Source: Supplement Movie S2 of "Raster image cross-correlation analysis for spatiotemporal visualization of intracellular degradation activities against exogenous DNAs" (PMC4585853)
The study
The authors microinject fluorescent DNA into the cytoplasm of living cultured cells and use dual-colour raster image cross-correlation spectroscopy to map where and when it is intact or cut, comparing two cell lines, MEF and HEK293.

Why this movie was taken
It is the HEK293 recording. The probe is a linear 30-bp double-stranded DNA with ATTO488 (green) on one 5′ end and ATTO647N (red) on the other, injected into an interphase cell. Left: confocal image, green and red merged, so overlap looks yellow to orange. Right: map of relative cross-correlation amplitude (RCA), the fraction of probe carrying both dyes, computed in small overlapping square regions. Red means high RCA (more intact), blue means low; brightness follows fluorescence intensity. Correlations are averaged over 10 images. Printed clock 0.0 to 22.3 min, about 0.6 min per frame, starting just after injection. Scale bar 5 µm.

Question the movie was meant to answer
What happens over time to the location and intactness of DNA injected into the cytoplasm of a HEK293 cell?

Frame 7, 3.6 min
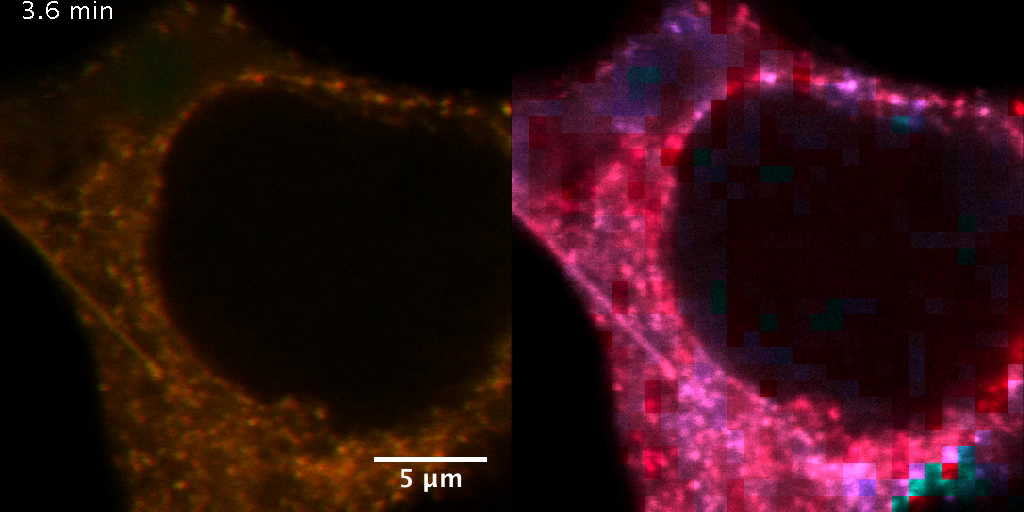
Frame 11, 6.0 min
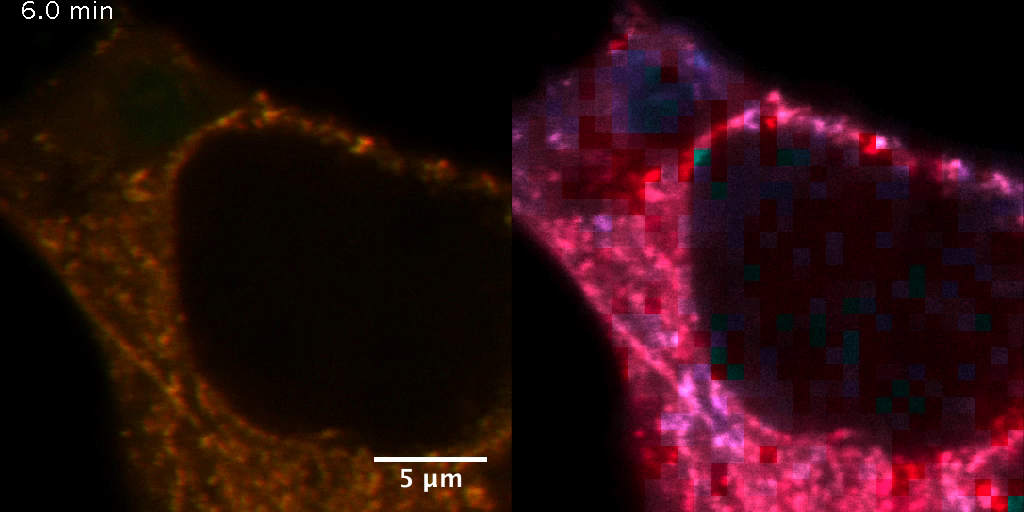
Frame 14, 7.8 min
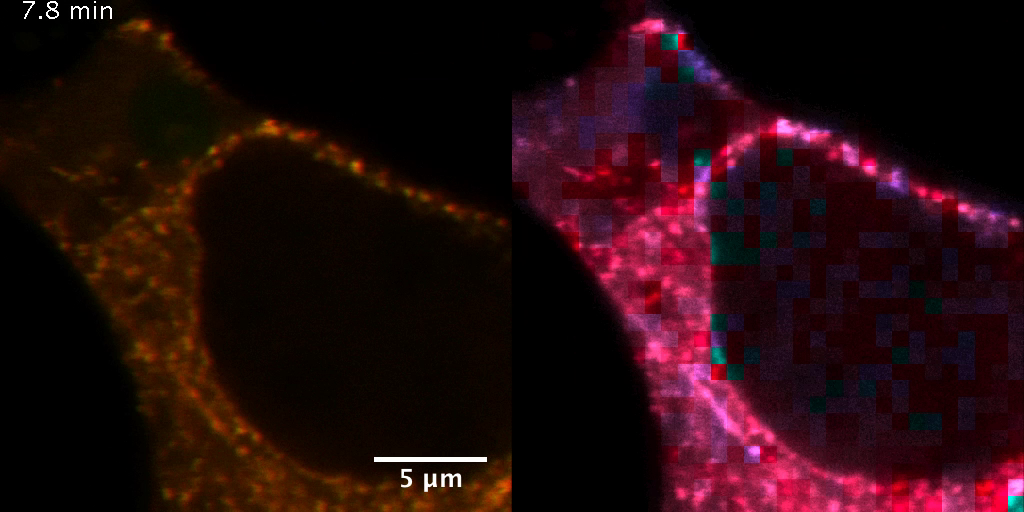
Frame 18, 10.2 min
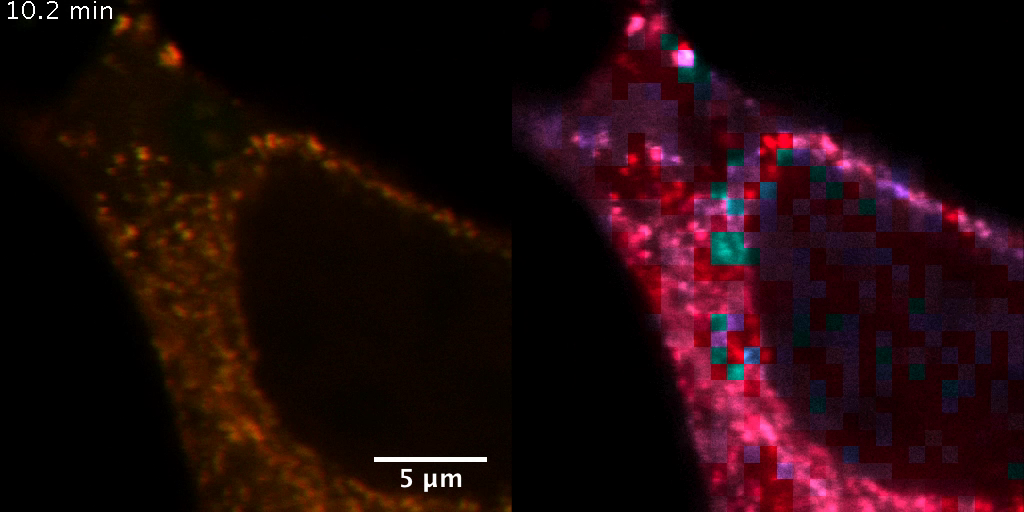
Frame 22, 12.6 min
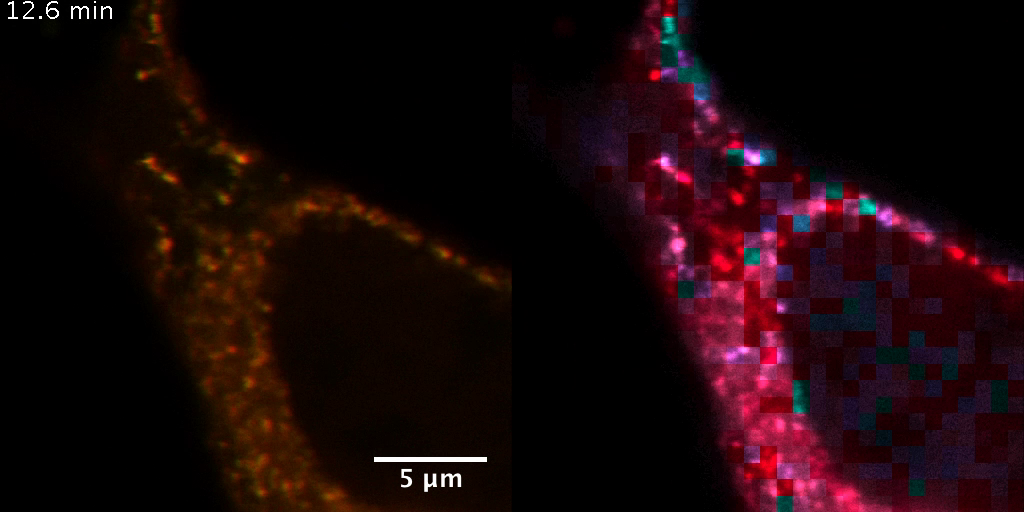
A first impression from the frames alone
One juxtanuclear zone may link the early ATTO647N-poor patch to the late low-RCA puncta cluster. Frames: from about 3.6 min a rounded ATTO647N-poor, low-RCA patch sits close to the upper corner of the nucleus. It stays near that corner as the cell slides, and a faint ATTO488-weighted area still lies among the puncta there around 11 to 15.7 min. From about 15.7 to 18.7 min low RCA recurs in the cluster at roughly the same position relative to the nucleus. Most other low-RCA squares stay fixed in the image. The notes treat patch and cluster as separate. RCA between the two periods is often high, so continuity is intermittent. Inference: this could be a pericentrosomal, Golgi or lysosome-rich area that first excludes the probe and then gathers it. Loss of dye pairing there would be the most credible local cutting in the movie, but autofluorescence in the ATTO488 channel is a serious alternative.

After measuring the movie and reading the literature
One travelling green body; local cutting not shown
In one cell, a round green-tinted zone about 3 µm across that holds little of the red dye sits beside the nucleus and moves with it, but its early and late "cut DNA" signals differ in kind, and the late one looks more like brief events smeared by a 10-image average than like DNA being cut there.

What is missing comes first. RCA from single raw images, an uninjected control, organelle markers and a nuclease-resistant probe cannot be had from these files, and one-frame steps were not counted in squares away from the body. Everything below is one body in one HEK293 cell in one movie.

The early patch is real. It is a smooth round zone about 3 µm wide whose centre lies 2.6-4.5 µm from the nuclear edge. Red drops nearly threefold inside it while green stays about level. It is already green-weighted when it enters the field at about 2-3 min. It can be followed as the cell slides from f5 to f27, fading while puncta gather around it; after f27 its colour contrast is weak (z = 1.9). So the reader's single travelling zone holds to about f27.

The RCA link is less clear. At the displayed timing the late low squares are not enriched at the body (9/53 against 12%). Compared with the body's place three frames earlier they are: 29/51 against 12%, and none of 174 overlapping control anchors matches. Early data also favour a lag of 1-3 frames, although the nuclear speckle gave a flat optimum the other way. This match speaks for the reader. At that lag the drop begins in f23-27, leaving f18-22 (0/54 low) as the clean gap.

The two episodes nevertheless differ. Early low squares are green-rich (excess 0.139); late ones hardly are (0.008). Four of six late squares fall by more than 0.5 in one frame, at about two onset times; two are less sharp. Low values then persist after the cell has left the square. Progressive cutting should not look like that; a few images dominating a running average could. That mechanism is inferred, and its trigger was not found.

For the early drop, unpaired green should lower a ratio that divides by green particles. But dilution predicts 0.4 where about 0.6 is seen, fails badly once puncta arrive (0.41-0.50 against 0.90-0.93), and green fraction does not track low RCA across the cytoplasm. Dilution is therefore only a plausible contributor. Whether the green is native fluorescence, free dye or fragments is unknown.

The paper prints the body in Fig. 5g,h without comment; Figs S3-S5 do not address it, though S3 gives RCA near 1.0 in the puncta zone. Fig. 4 was not opened. The nearest outside work sees partly degraded siRNA in small perinuclear structures, a different object.

Verdict: a travelling body is confirmed in one cell; continuous loss of dye pairing is not; local cutting is unsupported but not excluded.

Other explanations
CAUSE OF LOW RCA. (1) Local cutting in one compartment throughout, about 10%. For: lag-corrected low RCA on one path early and late; the drop may begin by f23-27. Against: RCA at the body recovers (0/54-0/59 low in f18-22), steps in 4 of 6 late squares, little late colour imbalance. Recovery could be replacement by intact probe, so it is not excluded. (2) Mixed: real ATTO488 fragments early, measurement effect late, about 15%. For: green excess falls from 0.62 to 0.26 of bulk green (f10-20; slope-dependent, and the same estimate rises again to about 0.6 by f26). Against: already green-weighted on entering the field at f4-6, though it was out of view before, so its build-up could not be seen. (3) Retreating cell edge alone: unlikely; vacated squares elsewhere 0.82, 11% low, against stable 0.82, 14% low. (4) Focus change: not excluded; late puncta blur and redden. (5) Repeated frames: none.
IDENTITY OF THE BODY, a separate question. Native fluorescence at 505-610 nm is my leading guess but untested. Free dye, fragments, a vacuole, or a Golgi-, lysosome- or centrosome-rich area cannot be told apart without markers; puncta surround it late.

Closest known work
Nearest known: PMC4585853 (opened), the source, which prints the body in Fig. 5g,h without comment. PMC4482072 (opened, passages): doubly labelled siRNA read by FRET; partially degraded siRNA gathers in small perinuclear structures about an hour after release. Same: two-dye integrity and a perinuclear site. Differs: siRNA, lipoplex delivery, probe-rich structures rather than a probe-poor body. PMC3995676 (opened, passages): microinjected doubly labelled DNA kept FRET and was generally even through the cell; no such body. PMC10559310 (opened, passages): exclusome gathering transfected plasmid DNA; differs in plasmid and in DNA accumulation. PMC6053083 (listing only): local RICS maps. Left as new: only the description of one travelling body in one cell, and the warning that step-like low-RCA squares in this map should not be read as cutting.

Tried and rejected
Late nucleus-relative distances were discarded because segmentation failed after f21; travelling anchors were used instead. Lag 0 alone gave no late enrichment, so lags 0-5 were tried and all reported; choosing the best lag favours a match. Dilution failed as a quantitative model. The retreating edge alone was rejected. A red-weighted blob as the late cause was not upheld: the automatic tracker jumped between spots. Red/green temporal variation was higher in low squares both early (1.78 against 1.24) and late (1.01 against 0.88), without a clear meaning. Speckle-versus-nucleus timing gave a flat optimum at about +2, in the opposite direction to the lag used, and did not settle the averaging window.

